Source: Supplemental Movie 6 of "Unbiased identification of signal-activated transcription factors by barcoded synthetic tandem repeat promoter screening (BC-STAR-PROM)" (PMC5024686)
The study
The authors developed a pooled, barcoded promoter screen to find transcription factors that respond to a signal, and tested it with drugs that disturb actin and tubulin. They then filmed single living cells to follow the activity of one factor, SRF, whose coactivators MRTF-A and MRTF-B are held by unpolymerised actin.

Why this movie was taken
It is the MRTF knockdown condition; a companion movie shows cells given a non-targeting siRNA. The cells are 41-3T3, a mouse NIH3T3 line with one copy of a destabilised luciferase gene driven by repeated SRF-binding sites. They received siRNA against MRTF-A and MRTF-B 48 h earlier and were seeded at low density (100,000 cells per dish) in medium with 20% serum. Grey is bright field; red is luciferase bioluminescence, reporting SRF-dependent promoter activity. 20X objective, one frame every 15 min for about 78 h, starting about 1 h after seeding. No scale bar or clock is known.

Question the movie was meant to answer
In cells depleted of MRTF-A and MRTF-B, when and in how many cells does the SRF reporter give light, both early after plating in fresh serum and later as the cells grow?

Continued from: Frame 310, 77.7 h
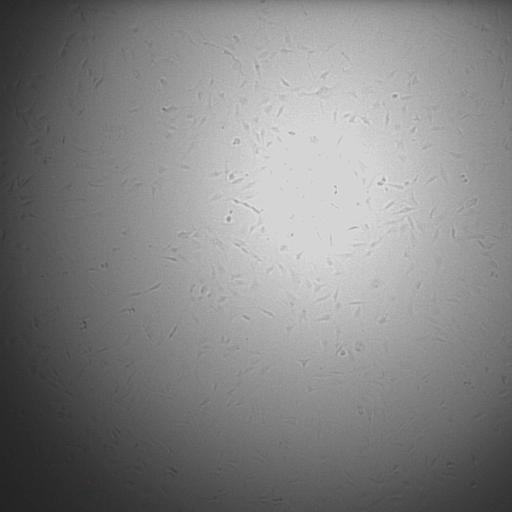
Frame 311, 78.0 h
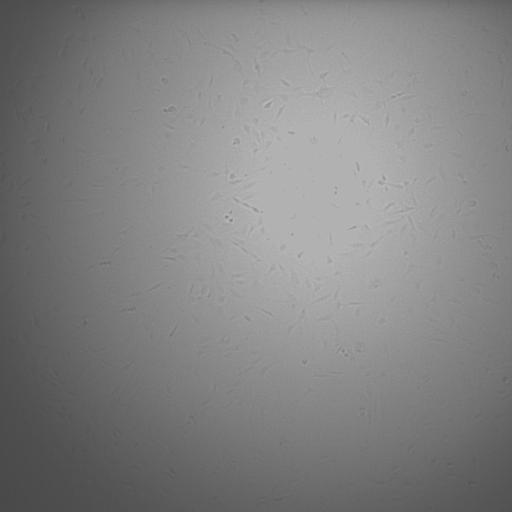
The SRF reporter stays silent as the movie ends: no cell shows detectable luciferase, as has been the case since about 76.5 h, and the dimmer illumination should not hide a bright source. Over the movie, the MRTF-depleted cells gave a minority early response, then scattered responders, a few of which stayed lit for several hours. In the companion control far more cells light early, but few remain lit this late, so the early phase rather than this silence shows what MRTF loss removes.

Division and respreading continue without reporter light. Left of the glare, a round, bright-rimmed cell becomes two bodies, so it probably cleaved within about 15 minutes. Upper right of the glare, a compact cell stretches into a spindle, and a close pair far to the left elongates, as daughters do when adhesion and actin reassemble. A three-pronged cell below the glare contracts instead, either retracting or entering mitosis.

The pair within the glare, formed by 77.2 h, is still compact, so respreading is not uniformly fast. The stalled upper-left cell also remains unspread.

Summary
SRF drives cytoskeletal genes. In other fibroblasts, serum and adhesion polymerise actin, which releases MRTFs to activate SRF, and MRTFs dominate the immediate serum response (PMC4018493); newly made actin then restrains them. Here siRNA targets both MRTFs, and destabilised luciferase reports recent SRF-dependent promoter activity.

Round cells attached and became spindles over the first 3 to 4 h, mostly without detectable light. A minority responded early: about two luciferase spots at 0 h rose to about a dozen at 2.5 h, sixteen at 3.3 h and eighteen at 4.5 h. The response waned from 5.8 h, with a few late starters at 7 to 12 h, leaving about five sites at 14.3 h and one at 19.1 h. The last early responder was lost at about 22 h. Cell bodies remained where several signals faded, so promoter shut-off and luciferase decay explain this better than cell loss.

After a nearly silent gap at about 22 to 25 h, scattered cells lit, some for minutes and some for six hours or more. Separate cells were active at about 26 to 34, 39 to 44 and 42 to 52 h. A dividing group left of the glare was lit on and off from 49.3 to 76.2 h, and a right-edge group from 54 to 75 h. No responder remained after about 76.5 h. Meanwhile dark cells migrated, divided and respread, and the culture became visibly denser.

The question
Within this condition the movie gives a fairly clear answer. Early light comes from a minority, at most about eighteen sites, roughly a tenth of visible cells; it appears mainly at 1.0 to 4.5 h, or about 2 to 5.5 h after seeding. Most responders are off by 11.1 to 14.3 h. Later, none to about six cells are lit at once, with the late maximum at 63 to 65 h (about six), and none after about 76.5 h.

The companion movie with non-targeting siRNA, filmed for the same time, looks different. Two dozen bright sites are already present in its first frame and about 65 at 4.5 h, against none and 15 here at the same brightness cut. At 19 to 75 h it averages about nine bright sites, against one or two here. This supports a large loss of the early serum response and of later activity after MRTF knockdown. The comparison is not calibrated: the control is displayed with more red background, so its weak cells are easier to see, and in the untransfected cells' movie few late sites are visible (0 to 4). The early difference is therefore firmer than the late one. The control is also almost dark by 74 to 78 h, so the final silence here is not evidence of knockdown. Knockdown efficiency is not shown, and uneven illumination, dim edges and a possibly saturated display limit counts.

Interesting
1. Late light clusters in groups that divide. Left of the glare, a glowing cell divided at about 53.6 h; one daughter re-lit from 54.8 h and stayed lit, with dips, for most of the next ten hours, and a neighbour joined it. At the right edge, the brightest cell of 61.4 to 65.7 h lost its light and divided by 66.9 h. The movie's own legend says SRF induction around division is dampened by this siRNA, so these may be cells that kept MRTF. Confidence is moderate for the divisions, low for lineage. Track lineages, stain for MRTF-A and MRTF-B after filming, and compare related with unrelated pairs.

2. Light sometimes follows cell compactness: one cell, probably the same throughout, glowed when compact at 50.8 and 51.6 to 52.6 h and was dark when stretched at 51.1 and 53.1 h, changes fast for luciferase turnover. Rounding may concentrate weak light, or actin changes may activate SRF. Confidence is low to moderate, since other cells rounded without light. Compare whole-cell light with a constitutive luciferase and an SRF-site mutant.

3. Cells round, divide and respread without detectable reporter light, one completing rounding and division within about 45 minutes at 18.1 to 18.9 h. I am confident of the divisions, but they do not show that proliferation is independent of SRF: fibroblasts genetically lacking MRTFs or SRF proliferate very slowly (PMC12813672), and siRNA leaves residual MRTF. Measure cycle length and time in mitosis in control, knockdown and knockout cells.

